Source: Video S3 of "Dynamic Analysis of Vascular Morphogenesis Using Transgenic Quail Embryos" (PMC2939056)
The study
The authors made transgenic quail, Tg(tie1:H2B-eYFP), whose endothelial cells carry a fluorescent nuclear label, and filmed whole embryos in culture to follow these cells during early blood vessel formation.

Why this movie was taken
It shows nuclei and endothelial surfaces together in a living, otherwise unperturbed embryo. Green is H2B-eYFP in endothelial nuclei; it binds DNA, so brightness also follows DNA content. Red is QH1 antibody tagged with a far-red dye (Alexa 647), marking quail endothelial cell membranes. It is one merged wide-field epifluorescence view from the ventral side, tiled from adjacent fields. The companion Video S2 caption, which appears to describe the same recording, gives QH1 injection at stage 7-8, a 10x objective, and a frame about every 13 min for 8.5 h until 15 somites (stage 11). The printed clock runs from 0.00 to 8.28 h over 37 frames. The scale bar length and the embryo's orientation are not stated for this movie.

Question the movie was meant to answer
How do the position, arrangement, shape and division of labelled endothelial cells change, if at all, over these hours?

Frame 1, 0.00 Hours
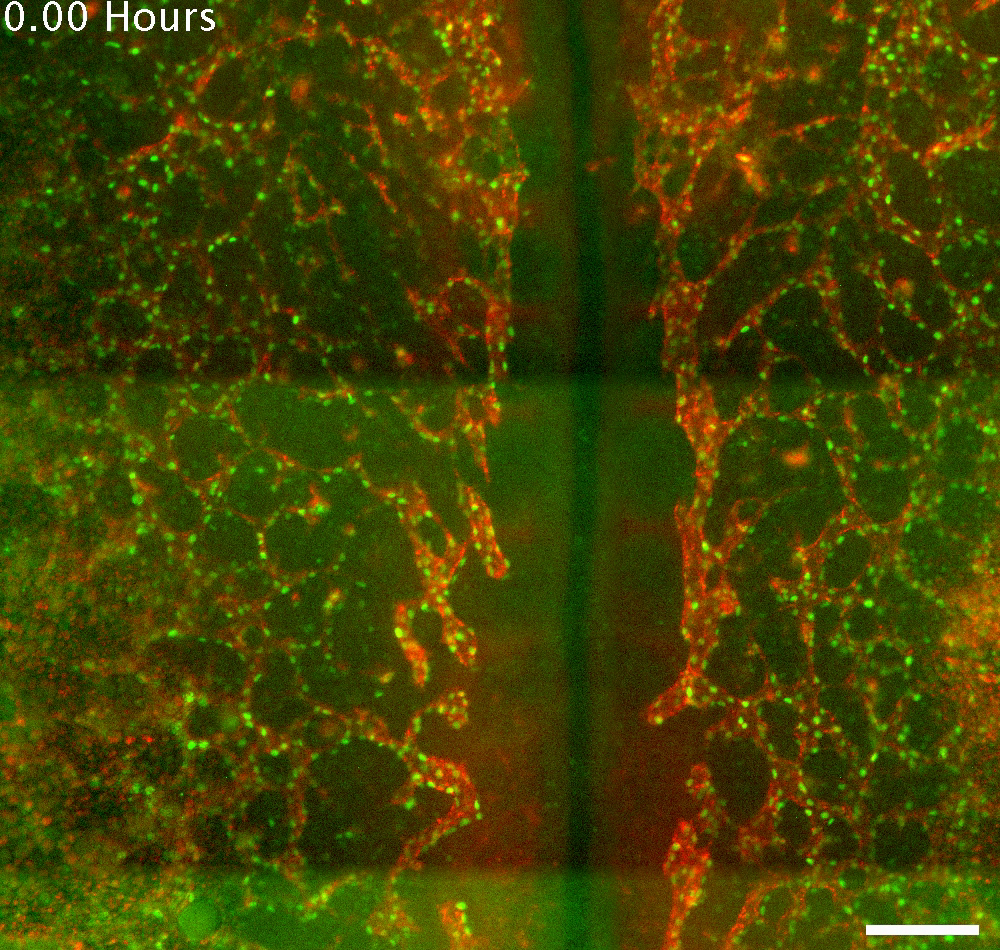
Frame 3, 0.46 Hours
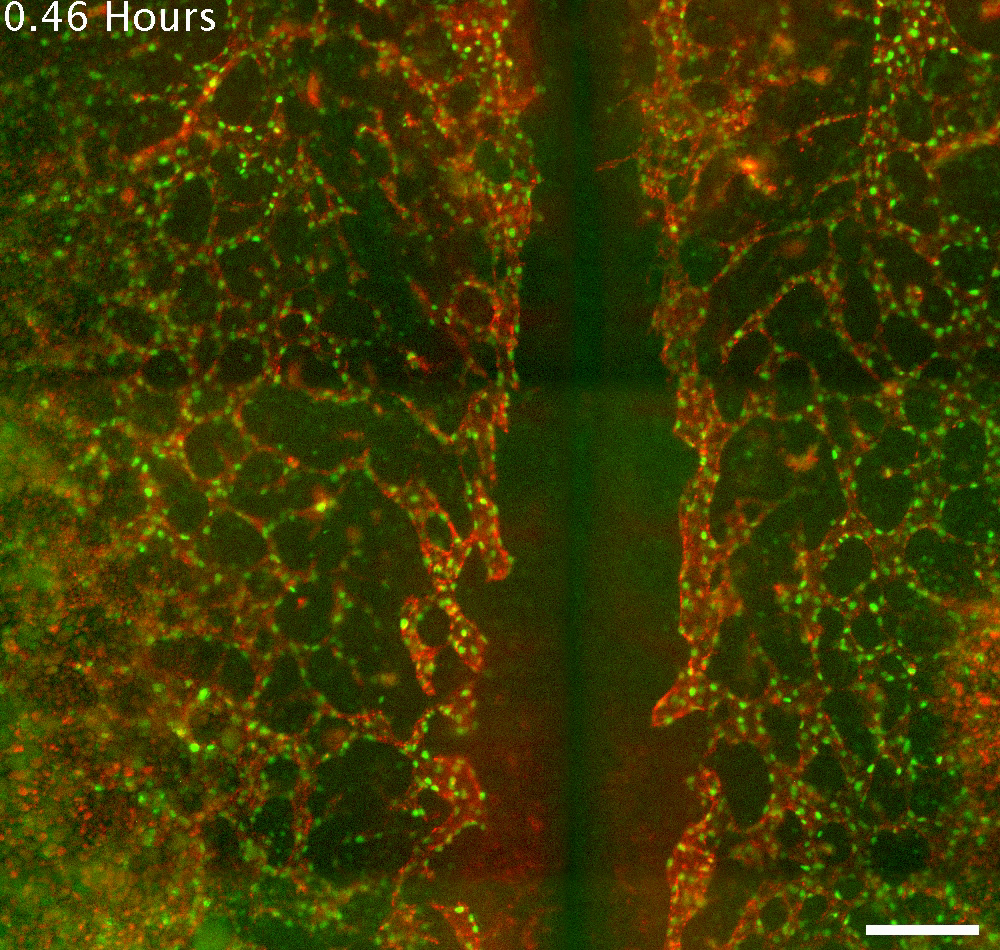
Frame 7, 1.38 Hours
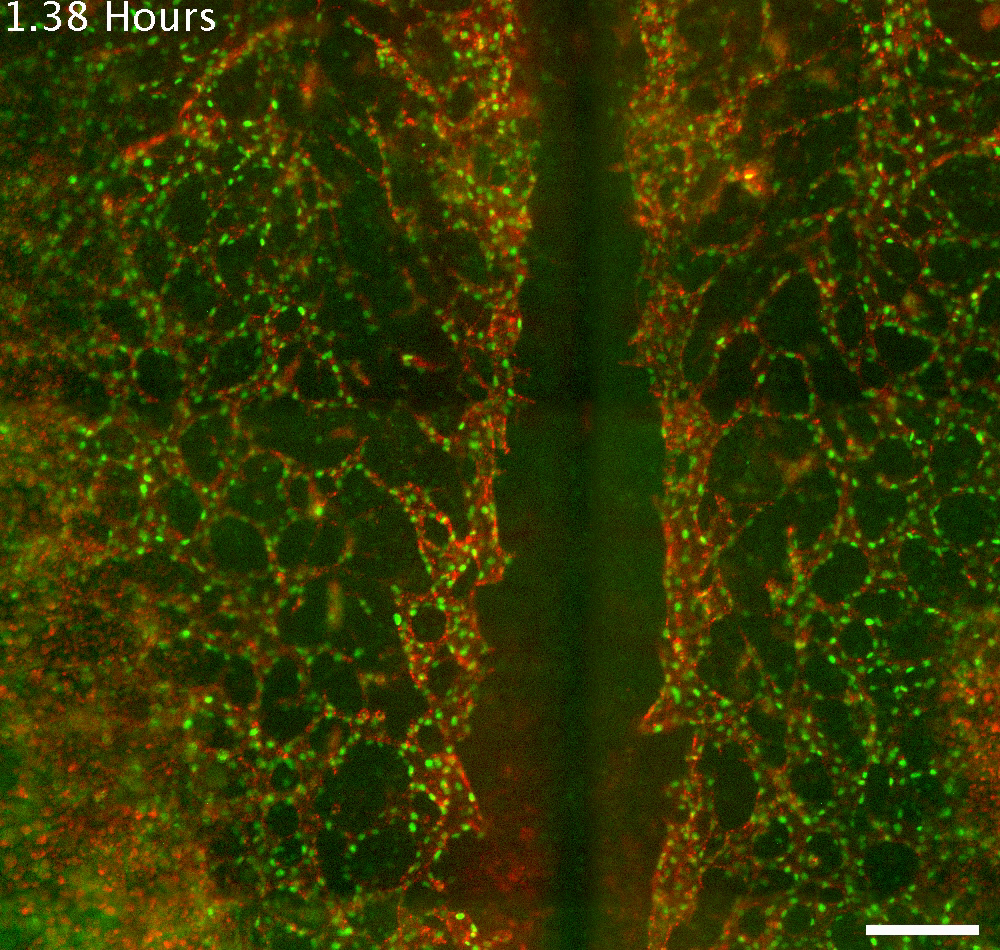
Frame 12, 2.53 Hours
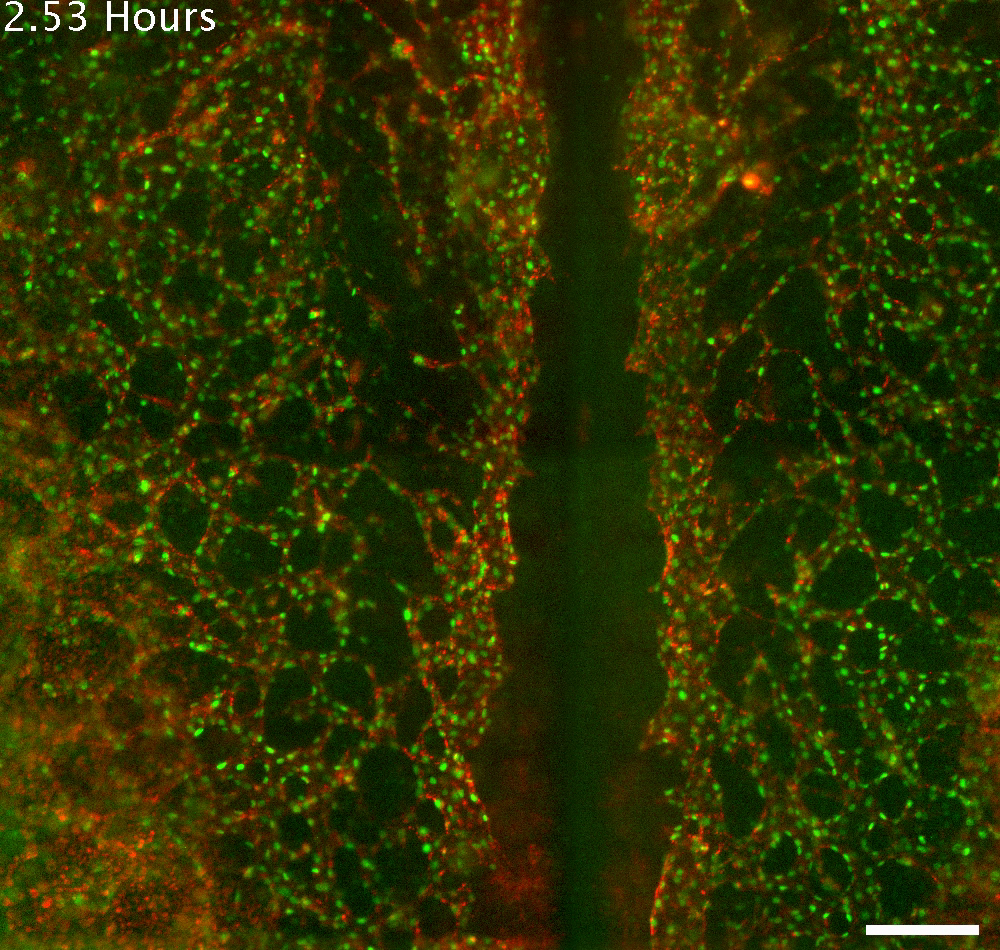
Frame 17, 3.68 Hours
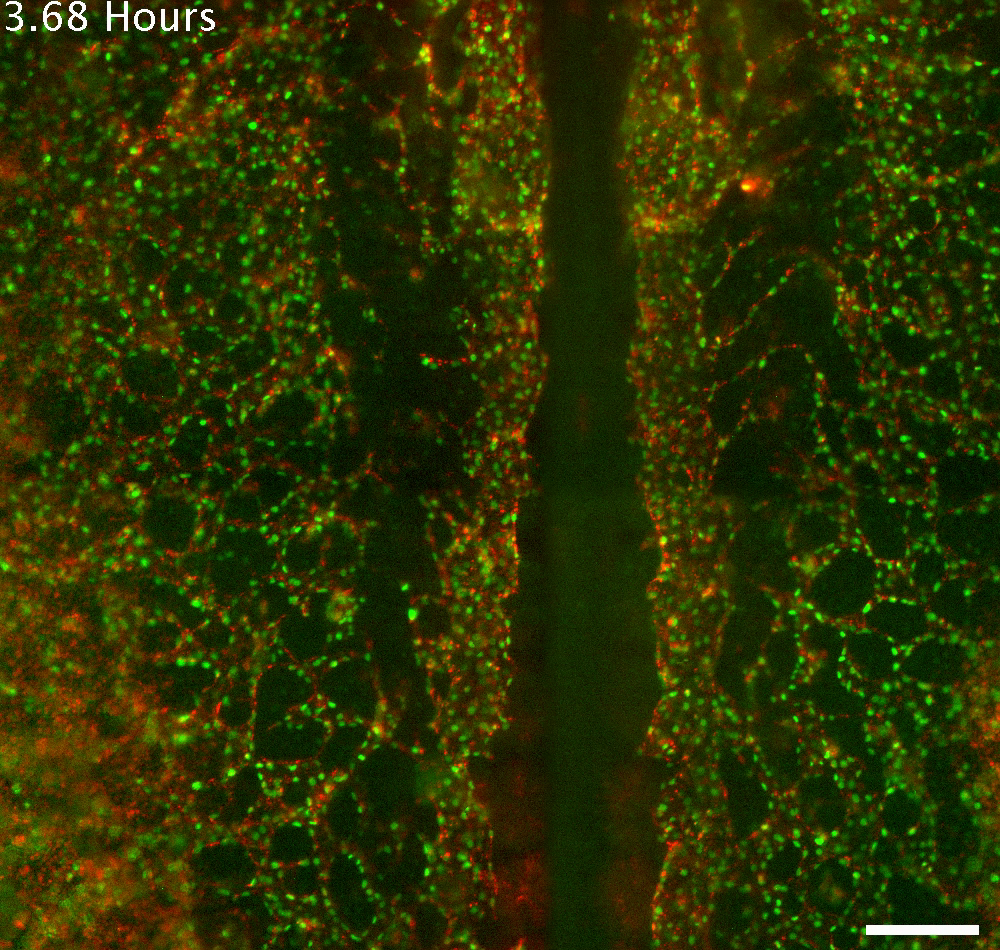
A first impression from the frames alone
The avascular strip forms by merging existing islands, leaving QH1-rich stumps on the plexus side. Seen: large avascular islands already lie against the cord early on. The strands separating them thin on the aortic side until the islands read as one lengthwise clear strip. At least two hazy, tapering QH1-rich foci remain on the plexus margin where strands had pointed to the aorta, and a bowed nucleated chain later links or bounds them. Inference: aorta and plexus may separate by loss of island walls near the aorta, not by a uniform gap opening, and the remaining arc becomes the plexus's new medial edge. The notes describe strip widening but not this origin. Strands leaving the focal plane could look similar.

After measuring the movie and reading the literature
Avascular strip beside aorta grows from existing islands
In a living quail embryo, a vessel-free strip beside the forming aorta takes shape as thin vessel walls between existing vessel-free islands fade; three of five lost walls lasted longest on the side away from the aorta, and the walls can re-form.

Beside the trunk aorta of this quail embryo a clear strip separates the vessel from the lateral plexus. The first reader proposed that existing islands merge, that walls between them fail on the aortic side, and that QH1-rich stumps remain on the plexus side. The decisive test, 3D proof that walls break rather than leave focus, cannot be run on this movie.

Large islands border both cords from the start. On the left, full-width bridges fall from 2 to 0 by frame 18, with two single-frame returns, and the longest clear run grows from about 240 px to the whole 380 px window. On the right the run was already nearly complete at frame 7; bridges reach 0 in frames 16-22, mostly return in frames 23-33, and vanish again. Tracked back to frame 7, 90% of the right strip was already avascular against a 69% baseline; on the left it was 73% against 71%, a failed test. Unequal drift also adds width.

Six walls were traced against lines in clear islands. Five were lost. The plexus end lasted longest in three, one faded from the plexus side, and one was mixed. This corrects my eye reading, which found only one aortic-side case. However, a moving tile seam lay on or near three of the five lost walls at the time. The two walls clear of it, left y 840 and right y 610, both keep the plexus end longest. That is a hint, not a rule.

The named foci are poor stumps. The left one is visible by about frame 11 beside a wall that never falls to background in frames 9-33; that wall is the supposedly later bowed chain. The right taper is a free tip by frame 5. In Video S6, which by eye shows a similar sequence on its right side, comparable rods exist from frame 1. I infer that the main left focus is probably a separate out-of-focus vessel.

The source paper already reports an avascular region beside the aortae, formed as endothelial cells enter the aorta or move laterally, and says it is transient. Its Figures 2-5 do not plot wall loss. Coalescent angiogenesis in chick CAM describes islands lost inside an emerging vessel and enlarged beside it. What remains new is modest: that pattern at the dorsal aorta, with re-bridging, clearest on one side of one embryo. Cause and cell fate are untested.

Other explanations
1. First reader's fuller version: walls fail near the aorta and leave plexus stumps. About 15% as a general rule in this embryo. For: 3 of 5 lost walls keep the plexus end longest, including both walls clear of the seam. Against: 1 of 5 is the reverse, 1 is mixed, only 2 are strictly aortic-half-first; aortic anchors were placed by hand, which can create false low aortic values; the two named foci predate breaks or sit by an unbroken wall.
2. Walls leave the focal plane or dim at the moving tile seam. About 20%. For: single-plane wide-field view; seam on 3 of 5 lost walls at the time. Against: walls 2 and 3 fade away from it, and sharp in-focus nuclei persist on the plexus side.
3. Uniform gap opening by drift alone. About 5%, though drift adds width. Against: islands precede the strip and walls fade one by one.
4. Hazy QH1-rich foci are separate out-of-focus vessels, not strand remnants; about 65% for the main left focus, compatible with any of the above. For: in S6 similar rods exist from frame 1 and persist as blurred bars. Against: no z data or venous marker.

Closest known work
PMC2939056 (source, opened): same strip and polygon rearrangement; island merging not described.
PMC8669669 (opened, passages; coalescent angiogenesis, chick CAM): nearest mechanism. Islands are eliminated within an emerging vessel and enlarged beside it, mesh separates from vessel, less perfused segments regress. Differs in tissue and stage; flow was not measured here. What is left as new: that pattern beside the embryonic dorsal aorta, with re-bridging.
PMC7478591 (opened, passages): quail yolk sac model with avascular regions as interacting agents; not the aortic strip.
PMC3795766, PMC4401649 (search abstracts only): zebrafish pruning by EC rearrangement; same kind of segment loss, other vessels.

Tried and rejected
Automatic aortic-edge detection put the edge inside the aorta in later frames, in the main movie and S6; numbers not used. First kymograph run gave no output; rerun succeeded and changed my by-eye verdict from 1 of 5 to 3 of 5 plexus-end-last. Wall paths and edges were drawn by one observer, not blinded. Whether S2 is the same recording is unresolved: by eye S2 shows the anterior intestinal portal at frame 1, S3 only from about frame 25-27.

